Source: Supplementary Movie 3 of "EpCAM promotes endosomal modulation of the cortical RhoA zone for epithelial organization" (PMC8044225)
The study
The authors use Caco2 cells, a human intestinal epithelial line, with stable shRNA knockdown of EPCAM or a non-target control shRNA. They plate them at low density on collagen and test whether EpCAM, a transmembrane protein of epithelial cells, affects the shape, actomyosin contractility and movement of single cells.

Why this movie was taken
It is part of the basic description of how single cells behave after plating. The cells here are EPCAM knockdown cells (shEPCAM; which of the two shRNA clones is not stated). It is a single phase-contrast panel with no fluorescent marker, taken with a 20x objective. For these assays cells were treated with mitomycin C before seeding to prevent division, and seeded on collagen-coated glass-bottom dishes. Images are 6 min apart for 4 h; the printed clock reads hours:minutes, from 00:00 to 04:00. Scale bar 30 µm.

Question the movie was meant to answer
How do the outline, attachment and position of single EPCAM knockdown cells change, if at all, over the hours after plating?

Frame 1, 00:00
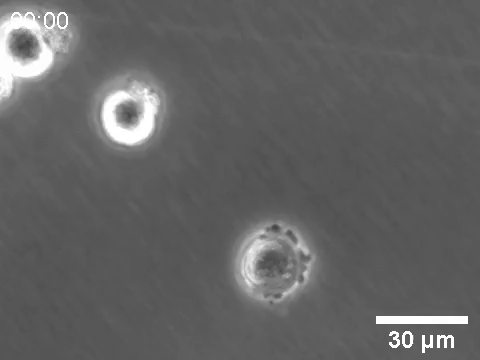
These are single Caco2 intestinal epithelial cells depleted of EpCAM and settling on collagen. A suspended epithelial cell is held round by its contractile actomyosin cortex. To spread, it binds collagen through integrins, pushes out actin-driven protrusions and builds adhesions that myosin II, largely under RhoA control, pulls against. Balanced around the edge, these forces give a round, stationary cell; once front and rear differ, the cell polarizes and crawls. The movie asks whether cells lacking EpCAM, with no established epithelial sheet around them, keep or break that symmetry. Mitomycin C should keep division from confusing the shape changes.

The cells are now at different early stages of attachment. The two upper cells are still tall and nearly spherical, since their thick bodies refract strongly into bright phase halos; the complete one is about 18 µm across. Each carries a ruffled or bleb-like patch on one side, which may be a first protrusion, though attached debris is possible. The lower cell is further along: its halo is weaker, so it is flatter, and it is about 23 µm wide with small dark lobes along much of its margin, probably blebs or short lamellipodia probing the collagen. None is elongated, and one frame cannot reveal movement.

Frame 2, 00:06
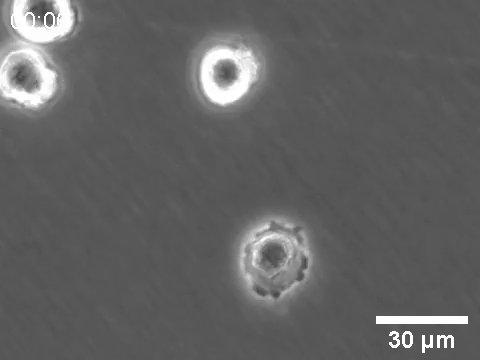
The upper cells are probably not yet anchored, while the lower one already is. The complete round cell has shifted about 35 µm in 6 min, roughly 6 µm/min, far faster than epithelial cells usually crawl, and it stays round and brightly haloed without a spread front. Probably medium flow carried it before its integrin bonds to collagen could hold. The two corner cells also appear displaced in a broadly similar direction, though their identities are uncertain across one interval. My earlier note therefore overstated the upper cells' attachment. The rough patch travelled with the round cell, so it is on the cell rather than the dish, but it may still be adhering debris.

The lower cell holds its place, as expected if adhesions grip the collagen. Its small dark lobes have rearranged around the margin, some now on the lower side, and a flatter skirt stands out around its thick centre. This suggests protrusions turning over around the edge, with little net spreading and no clear front.

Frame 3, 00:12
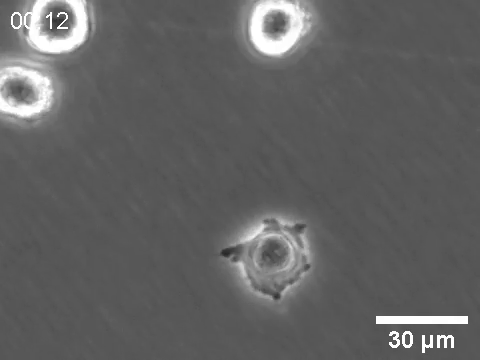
The lower cell is breaking its round symmetry while staying anchored. Its thick body, probably over the nucleus, stays put, but the thin skirt has drawn out into several dark-tipped points. The longest, pointing left, extends about 8 µm beyond the former edge within 6 min. The small lobes seen earlier were therefore probably early protrusions, a few of which have now gripped the collagen. Straight or slightly hollow margins between the points suggest that actomyosin tension pulls the edge inward between adhesion sites. With points in several directions, the cell has no single front yet.

The complete round cell moves another 22 µm or so, slower than before (about 4 µm/min), and remains unspread. Its rough patch keeps its orientation, so it probably slides rather than rolls. The corner cells move only about 5 µm, in different directions, so a uniform drift of all the loose cells, as I implied, no longer fits; uneven flow or partial tethering could explain this. Active movement led by the patch is less likely but not excluded.

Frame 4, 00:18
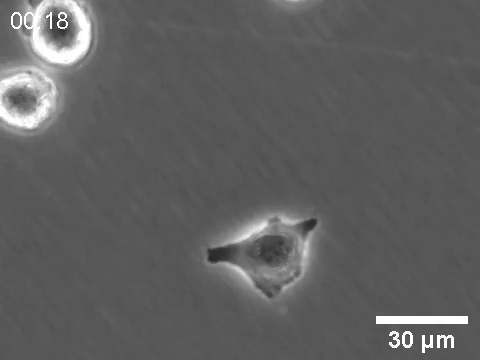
The anchored cell is concentrating its spreading into a few arms, moving from many small points toward a roughly two-ended shape. The left arm is now a solid, blunt-ended stalk that reaches about 4 µm farther, and the upper-right point grows by a similar amount, so the cell spans about 37 µm tip to tip. The lower point persists, while the small right-hand point flattens into the edge. Adhesions at the surviving tips probably hold while actomyosin tension draws in the margins between them, which are now clearly concave along the left arm. The bright ring around the central body has faded, so the body is flattening too. It has barely moved: opposed arms stretch the cell rather than carry it.

The loose round cell has almost left the view, moving about 16 µm and slowing further. The upper corner cell moves about 4 µm the opposite way, which again argues against uniform flow. Its neighbour's halo weakens beside an irregular margin, possibly early spreading.

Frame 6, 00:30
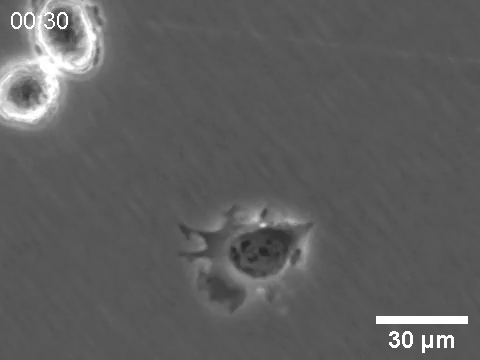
The anchored cell has switched from stretching between two arms to spreading as broad, thin sheets, so the two-ended shape I described was brief. The left arm first sent out a pointed spike while its base swelled; in the next 6 min it opened into a forked sheet, and a separate flat lobe about 15 µm wide spread at the lower left. Branched actin growth probably drives these sheets. The hollow edge of the fork suggests adhesions at its prongs with tension between them.

Spreading is now biased leftward: the left tip gains about 10 µm, the upper-right point stays nearly fixed, and the cell body shifts about 4 µm left. That hints at a front, but opposed adhesion persists. The dark spots now visible in the flatter body could be nucleoli or vesicles.

The upper corner cell becomes oval, with a thinner halo and thin dark patches outside its body, so it is probably starting to spread. Its neighbour has moved up against it and brightens only on the side near that contact; elsewhere its halo is about as strong as before, so its possible spreading has neither clearly advanced nor been lost. Overlapping halos hide whether they adhere.

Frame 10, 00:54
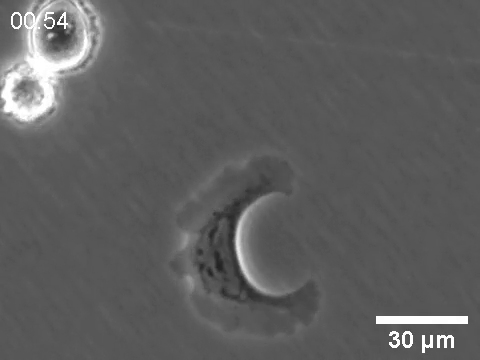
The anchored cell has broken symmetry, apparently more by retracting its rear than by advancing a front. Within 6 min its separate lobes are replaced by a thin lamella around most of the edge, probably driven by branched actin, while the right side becomes a smooth hollow. That edge pulls back about 14 µm over the next 18 min, slowing at the end, while the left tip gains only 2-3 µm. The lobes at each end spread apart, making a crescent about 60 µm long. The smooth arc suggests an actomyosin bundle under tension between adhesive arms. It appears to press the cell body leftward and flatten it against the lamella, so my earlier hint of a leading left front was overstated.

High RhoA-driven contractility would fit this shape, but nothing here reports it.

The corner cells stay touching, consistent with adhesion. The upper keeps a narrow, scalloped rim without spreading far; the lower shrinks slightly and turns knobbly, probably blebbing.

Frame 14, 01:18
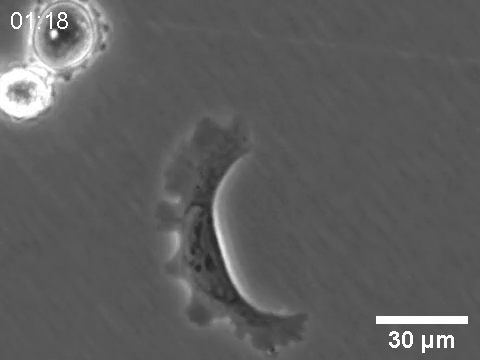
The anchored cell is now crawling slowly leftward while stretching sideways, so its crescent opens and lengthens from about 60 to 80 µm. Retraction resumes after a near pause: the smooth rear edge and the cell body each shift roughly 6-7 µm left in 24 min, about 0.3 µm/min. The rear arc also straightens, as a tense actomyosin bundle would if its ends were pulled apart. The upper arm climbs about 13 µm, the lower gains only 5-6 µm, and both end in ragged sheets, probably the main sites of branched actin growth.

The broad leading lamella did not last. It breaks into small lobes separated by hollow notches, and its lower-left part recedes, suggesting adhesions hold at the lobes while the edge between them is pulled back. An oval outline now encloses several dark spots that kept their arrangement, so these are probably nucleoli in a nucleus elongated along the cell.

The upper corner cell keeps its patchy rim without spreading much; its neighbour becomes smoother and brighter, so it is probably rounding up again.

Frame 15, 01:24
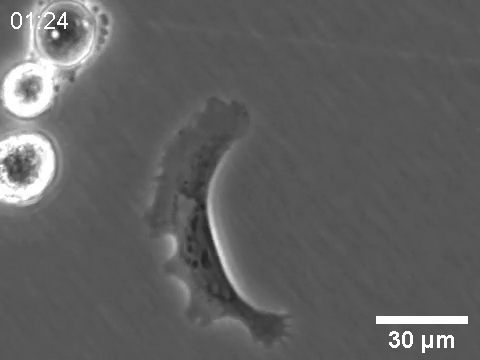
The anchored cell is skewing its spreading toward the upper half, so it now shifts lengthwise as well as leftward. The upper arm gains about 5 µm in 6 min, and the small lobes along the upper left edge merge into a continuous thin lamella that advances roughly 4 µm, probably by branched actin growth filling the gaps. The lower arm does the reverse: its ragged sheet narrows and pulls back about 5 µm. The fine spikes at its end lie where the sheet had been, so they are probably retraction fibres still stuck to collagen, although filopodia are possible. With one end gaining and the other losing, tip-to-tip length stays near 80 µm. The rear arc moves left only about 2 µm, close to its earlier rate, and the lower left notches persist.

The smaller corner cell is now smoothly round, supporting my view that it rounded up. Another round, unspread cell has entered from the left by at least 18 µm, too fast for crawling, so flow probably carried it.

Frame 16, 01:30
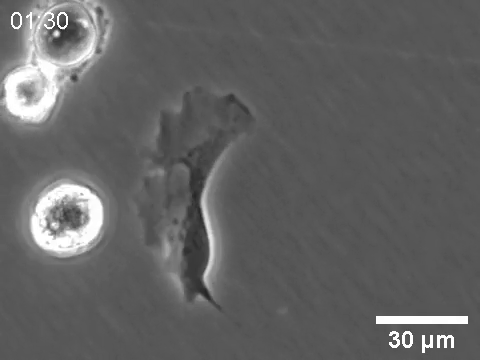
The anchored cell has let go at its lower end, resolving the tug-of-war between its arms. Within 6 min the lower arm collapses about 20 µm toward the body, leaving a tapered tail and a faint thread pointing back to its old site. This supports my reading of the earlier spikes as retraction fibres. Adhesions there probably failed under actomyosin pull. The rear arc's lower half now bulges outward, as a tense bundle might if it lost an anchor, while the upper half stays hollow.

The upper left lamella meanwhile spreads about 10 µm, and the lower left notches largely fill in. Dark creases across the sheet suggest ruffling from active branched actin growth. The cell shortens from about 80 to 73 µm and now resembles a broad front with a trailing tail. Release may have favoured this spreading, but the order within the interval is hidden.

The incoming round cell moves another 22 µm, still unspread, so it is probably being carried by flow. The corner pair stay touching.

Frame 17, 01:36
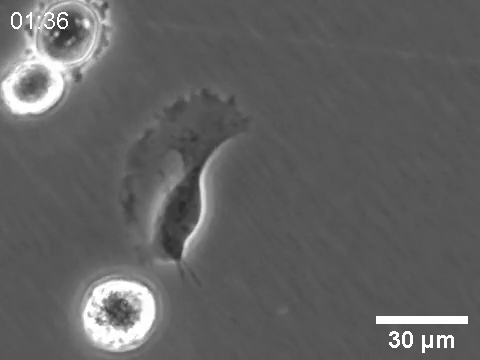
The anchored cell has converted its released tail into a compact rear behind a fan-shaped front, so it now has a clear front-rear axis. The tail tip retracts about 20 µm more in 6 min, shortening the cell from about 73 to 57 µm. Two thin, straight threads trail from the blunt new end toward the old attachment site, strengthening my reading of retraction fibres. Actomyosin contraction probably drives this collapse once the rear adhesions fail. The body thickens into a spindle edged by brighter halo, and its centre moves up and left.

The lamella advances another 4-6 µm along its left side, joining separate lobes into one broad arc, probably by branched actin growth. Small dark scallops along its upper edge suggest ruffling. The upper-right tip barely moves, so that end probably still grips.

The loose round cell travels about 35 µm past the anchored cell, still unspread, so flow remains likely. The corner pair stay touching, with many small lobes rimming the upper cell.

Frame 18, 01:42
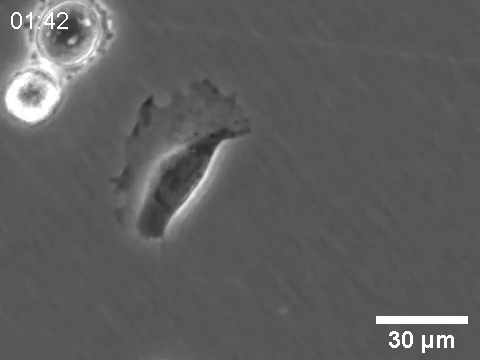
The anchored cell is now pulling its whole rear forward, turning the previous shape change into net movement: its thick body rises about 11 µm in 6 min with almost no sideways shift. The tail end retracts a further 12 µm or so, slower than the earlier 20 µm collapses, and swings toward the left as the spindle-shaped body tilts. The upper-right tip stays nearly fixed, so that adhesion probably acts as a pivot. The rear margin has lost its hollow upper curve and become nearly straight, perhaps because the body swelled against it as the tail contents were drawn in by actomyosin contraction. The trailing threads are reduced to one faint strand, as expected if retraction fibres detach or are reabsorbed.

The front gains only about 3 µm at its top and left, and its smooth arc breaks into dark, pointed patches, probably ruffles or small protrusions.

The loose round cell has left the view, again consistent with flow. In the corner, the lower cell's body shifts about 3 µm away, but the upper cell's lobed rim seems to bridge the gap.

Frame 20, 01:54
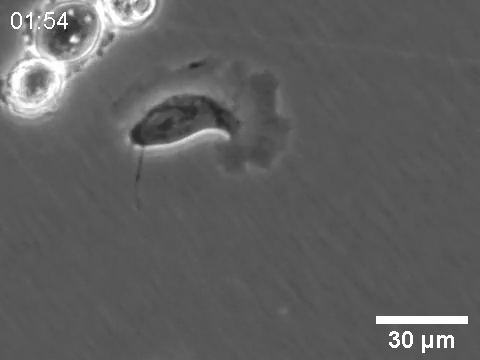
The anchored cell is turning while it crawls. Its nucleus-bearing body moves about 20 µm upward in 12 min, roughly 1.7 µm/min and several times its earlier pace. The tail end comes forward about 14 then 18 µm, swinging the body almost crosswise, probably as actomyosin contraction pulls in the poorly anchored rear. A thin retraction fibre, about 20 µm long, still trails toward the old attachment.

The front is being rebuilt on another side. The top edge gains about 6 µm, then stalls, and its broad sheet fades except for a dark ruffle. The lower-left lamella is lost, while a new lamella opens at the upper-right end and wraps about 13 µm outward and downward, probably by branched actin growth. My earlier pivot is thus not just an anchor; it has become a protrusive site. Polarity is strong but its direction is unstable.

The lower corner cell's halo weakens above an irregular rim, possibly renewed spreading, and a third round cell now abuts its neighbour.

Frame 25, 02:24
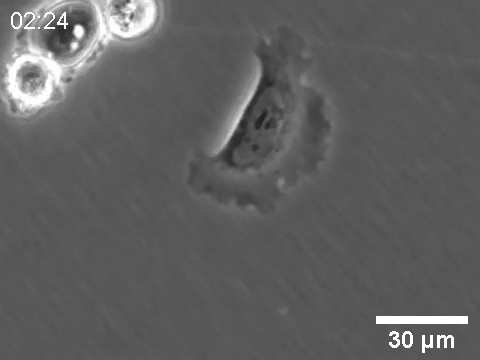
The anchored cell now keeps one clear front and rear while it steers through a long clockwise turn. Its nucleus-bearing body first travels about 18 µm up and right in 12 min (1.5 µm/min), then curves down and right at roughly 0.9 µm/min. The smooth rear margin turns about 120°, fastest early on, and the nucleus swings with it.

A broad lamella now covers the outer side, even spreading from the former tail end, so the upper sheet I called fading was probably thinned or quickly rebuilt. The last retraction fibre has gone. The right and lower edges advance about 13 µm, probably by branched actin growth. The former tail end, now the upper-left tip, never fully holds: from 02:00 it slides about 10 µm up and right in each 6 min, then swings in by more than 20 µm between 02:12 and 02:18, suggesting weak grip followed by adhesion release. The opposite end of the rear shifts far less. Contractile actomyosin probably keeps the rear smooth and free of protrusions, and this uneven grip at its two ends could drive the turn. My "unstable" direction now looks more like a sustained turn.

The corner cells remain round and touching; the lower keeps a thin scalloped skirt. Bright spheres a few micrometres across enlarge inside the bigger one, probably vacuoles.

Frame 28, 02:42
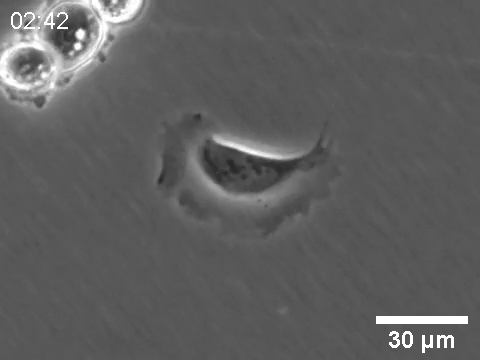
The anchored cell keeps its front and rear while its clockwise turn continues, so its heading has reversed from upward about 50 min ago to downward and slightly left. Its body travels about 16 µm in 18 min (0.9 µm/min), and the rear margin swings about 75°, fastest in the middle.

The two ends work unequally. The upper end comes in first, by nearly 20 µm in 6 min, leaving a thin thread, probably a retraction fibre. It then sharpens into a spiky trailing tip. The opposite, left end keeps spreading and climbs about 13 µm around its side of the body, probably by branched actin growth. This supports uneven grip and protrusion as the cause of the turn.

The rear bulges briefly, then flattens and moves in about 8 µm, suggesting renewed actomyosin contraction. The body becomes a compact half-moon with a brighter halo, so it is probably thickening behind the thin lamella.

The corner cells draw into a closer row. The lower one's halo thins, perhaps with slight flattening, but it keeps only its narrow lobed skirt.

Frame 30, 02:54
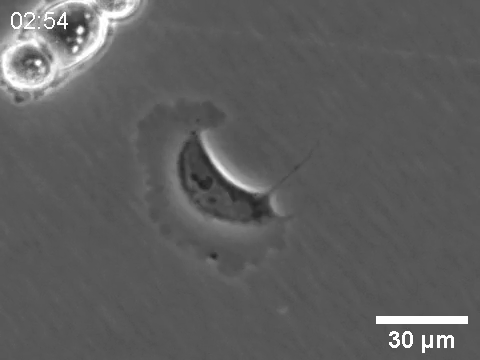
The anchored cell is crawling down and left while its clockwise turn slows, driven by a front that outgrows a failing right end. Its body moves about 11 µm in 12 min (0.9 µm/min, unchanged), but the rear margin turns only about 30°. The upper-left lamella spreads about 6 µm outward and hooks around that end of the body within the first 6 min, then nearly stalls, while the lower edge advances steadily by about 12 µm. The dark ruffles fade into an even, finely scalloped sheet, so branched actin growth is probably now extending the lamella flat along the collagen.

The right end draws in about 16 µm, leaving a 20-25 µm thread that runs back to near its former tip, which supports a retraction fibre still stuck there. A small hollow between this thread and a second spike suggests actomyosin tension between the last adhesions. The rear becomes more deeply concave.

The corner cells stay touching and round. The lower one's lobed skirt shrinks, so my suggested flattening was not sustained.

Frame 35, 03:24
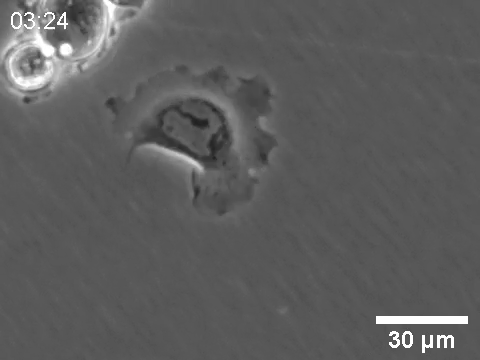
The anchored cell resumes its clockwise turn by opening a new front through its old rear, so the slowing I described did not last. Around 03:06 a small protrusion breaks out mid-rear, beside the cusp holding the retraction fibre. Within 6 min it fills most of the upper hollow and joins the upper lamella. Local loss of contractility at a surviving adhesion, letting branched actin grow there, is a plausible cause, and it shows the smooth rear is not permanently protrusion-free.

The lower hollow remains as the rear. The lower end thins into a tail and then collapses about 25 µm in 6 min, probably as adhesions fail under actomyosin pull. The rear swings about 150-160°, and the body, after drifting left, moves about 5 µm per interval up, then about 7 µm up and right (0.8-1.1 µm/min). A rounder nuclear outline and broader body suggest flattening.

The corner cells stay touching. Bright spheres up to about 5 µm across, inside both cells rather than outside them, shift to lie beside their junction, so they are probably vacuoles. Thin lobes beside the upper cells suggest limited spreading.

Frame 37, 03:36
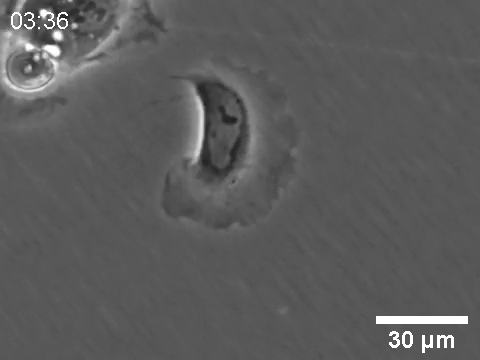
The anchored cell continues its clockwise turn and now heads right, with a single smooth rear again. Its nucleus-bearing body moves about 10 µm rightward in 12 min (0.8 µm/min), and the rear margin swings from facing down to facing left, roughly 70°, mostly in the first 6 min. The upper-left end leads by letting go, drawing in about 17 µm and leaving two thin threads, probably retraction fibres. The rear is cusped where one thread holds, then becomes a smooth arc as that thread seems to detach, fitting release of a tense actomyosin margin. The lower lamella then spreads about 10 µm left around its end, mostly late, while the right edge gains 6-7 µm and its ragged lobes merge, probably by branched actin growth. The nucleus lengthens along the rear, so the broadening I noted was brief.

The larger corner cell is now flattening, since its halo fades from 03:30, and a flat, ragged sheet extends outward beside it. The third cell, which abutted it just there, can no longer be made out, so part of this sheet may be that cell's. The smaller stays round, though a thin sheet of uncertain origin lies below it.

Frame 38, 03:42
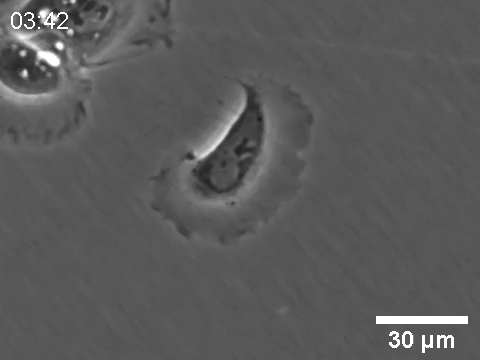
The anchored cell keeps turning clockwise, now heading down and right, because it releases one end of its rear while the other holds. The upper end swings inward about 17 µm as the lower end barely moves, rotating the rear margin by about 40°. A faint thread and small specks remain where the upper end had been, probably retraction-fibre remnants. The smooth margin fits actomyosin tension pivoting about a surviving adhesion. The nucleus-bearing body moves about 7 µm in 6 min, while the lamella advances 4-5 µm along its left, lower and right edges, probably by branched actin growth. Dark scallops reappear there, suggesting ruffles. One dark spot near the nucleus becomes branched, so a fold or vesicle cluster now seems as plausible as a nucleolus.

The smaller corner cell appears to start spreading: its round outline gives way to a broader, dark body above a fan-shaped lamella about 16 µm deep. The thin sheet noted earlier therefore probably belonged to it, although a flat neighbour beneath it remains possible.

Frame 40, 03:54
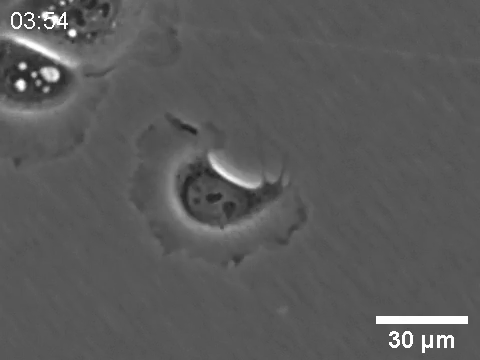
The anchored cell keeps turning clockwise in two steps: its left end spreads first, then its right end lets go. By 03:48 the left lamella has begun climbing around the rear, while the upper-right tip swings about 10 µm sideways and still grips. In the next 6 min that tip collapses nearly 30 µm, leaving two or three faint threads, probably retraction fibres, beside small cusps. The rear margin turns roughly 80°, mostly then, to face up and right. Over 12 min the left lamella climbs about 15 µm, probably by branched actin growth, and ends in a dark fold, likely a ruffle. The body moves about 7 µm in each interval (1.2 µm/min), down and then down and left, whereas the lower edge advances only 5-7 µm, nearly all late. The body thus first crowds toward a stalled front, which then moves on. The nucleus rounds, and the branched dark spot resolves into separate compact ones, so nucleoli plus a nuclear fold are plausible.

Both corner cells are clearly spreading now. Their ruffled edges smooth into broad lamellae, and a straight boundary is clear between them by 03:48, consistent with a contact. The bright spheres stand out within their flattened bodies, as expected of vacuoles.

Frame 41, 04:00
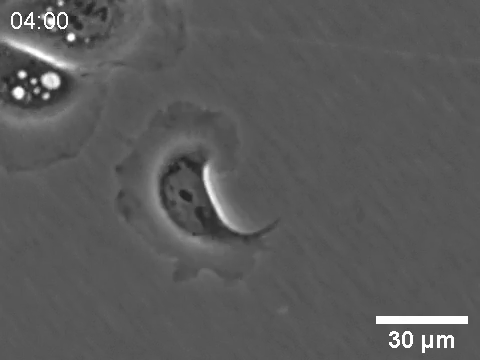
The anchored cell ends the movie still polarized and turning clockwise, now heading mainly left. Its nucleus-bearing body moves about 9 µm in 6 min (1.5 µm/min), and the rear margin rotates roughly 25° to face mostly right. The upper lamella unfolds its dark ruffle into a flat sheet, climbs about 6 µm and hooks around the upper end, probably by branched actin growth. Meanwhile the opposite end loses its lamella, and its cusps and threads give way to one thin, curved tail, as expected if most adhesions there have failed. The smooth, deeply concave rear again suggests a contractile actomyosin margin.

The corner cells keep their straight boundary while their lamellae become smoother, so spreading is holding.

Over 4 h, then, this EpCAM-depleted cell spread, broke symmetry, and crawled through repeated turns, while the corner cells spread late and next to neighbours. The cell can therefore sustain polarity and contractile shape changes, but without a control this movie cannot attribute its behaviour to EpCAM loss.

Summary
Single EpCAM-depleted epithelial cells grip collagen, probably through integrins, extend thin sheets, probably by branched actin growth, and retract weakly held edges, probably by actomyosin pull. A round, unspread cell drifts away by about 00:18, probably carried by flow. The anchored cell starts round, pushes out points by 00:12 and forms broad sheets by 00:30. It breaks symmetry by 00:36, when its right side becomes a retracting hollow, and is a crescent by 00:54. The crescent stretches to about 80 µm by 01:18. Its lower arm lets go between 01:24 and 01:30, and by 01:42 the cell has a clear front and rear. From 01:54 it crawls at about 1 µm/min (0.7-1.6) and turns clockwise through repeated cycles: one end of the rear releases, often leaving retraction fibres, while the lamella advances around the other. The touching corner cells stay round for over 3 h, then flatten and spread from about 03:30, with a straight boundary between them by 03:48.

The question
Partly answered. For one cell that stays single, the outline goes from round (00:00) to crescent (00:54), then to a broad front with a compact rear (01:42), and the lamella-and-concave-rear form recurs (02:54, 04:00). Attachment strengthens and then keeps turning over, as shown by arm collapses at 01:30-01:36 and 03:54 and the trailing thread at 02:54. The cell crawls well over 100 µm, but turning leaves it only about 35 µm from its start. The corner cells contact neighbours and spread late, so they are weak examples.

Two other movies of the study give context. In the control movie (Movie 1) cells become compact, elongated and mobile, so polarity and crawling do not need EpCAM loss. In another knockdown movie (Movie 2) two cells stay broadly rounded and move little over 3 h, so the cell here shows one of several knockdown behaviours. Its wide C-shape is not seen among the few control cells. Other work reports that EpCAM loss increases myosin activation and spreading in MDCK cells [PMC6179577], but nothing here reports RhoA or myosin, and so few cells cannot show how typical this is or what causes it.

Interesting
The crawling cell turns clockwise by about 1.7 turns between 01:54 and 04:00. Isolated Caco2 cells on collagen rotate their nuclei clockwise as seen from above, at about 50° per hour and with a need for myosin II, but that was measured in non-migrating cells [PMC12387757]. The turn here is nearly six times faster and involves the whole cell. A model of contractile cells gives circular paths without built-in handedness, once myosin at the rear becomes lopsided [PMC5705165]. The turning is certain; a handed bias is a guess from one cell, and the viewing side is not stated. Test: score handedness in many control and knockdown cells, with and without myosin II inhibition.

A new front breaks through the old rear around 03:06, beside a retraction fibre. A surviving adhesion might locally lower contractility or activate Rac. The event is clear, the cause uncertain. Test: image RhoA and Rac sensors with paxillin, and cut fibres by laser.

Bright spheres appear inside the larger corner cell around 01:00 and enlarge while it is still round, so flattening does not merely reveal them. They lie beside the junction by 03:24. They could be macropinosomes or vacuolar apical compartments; similar structures form in Caco2 monolayers deprived of calcium, and in MDCK cells such compartments fuse at new contacts [PMC13547361]. A lone knockdown cell in Movie 2 also holds bright spheres, so contact is not required. I am fairly sure they are vacuoles, but unsure of their type. Test: dextran uptake, and villin and F-actin staining, in control and knockdown cells.

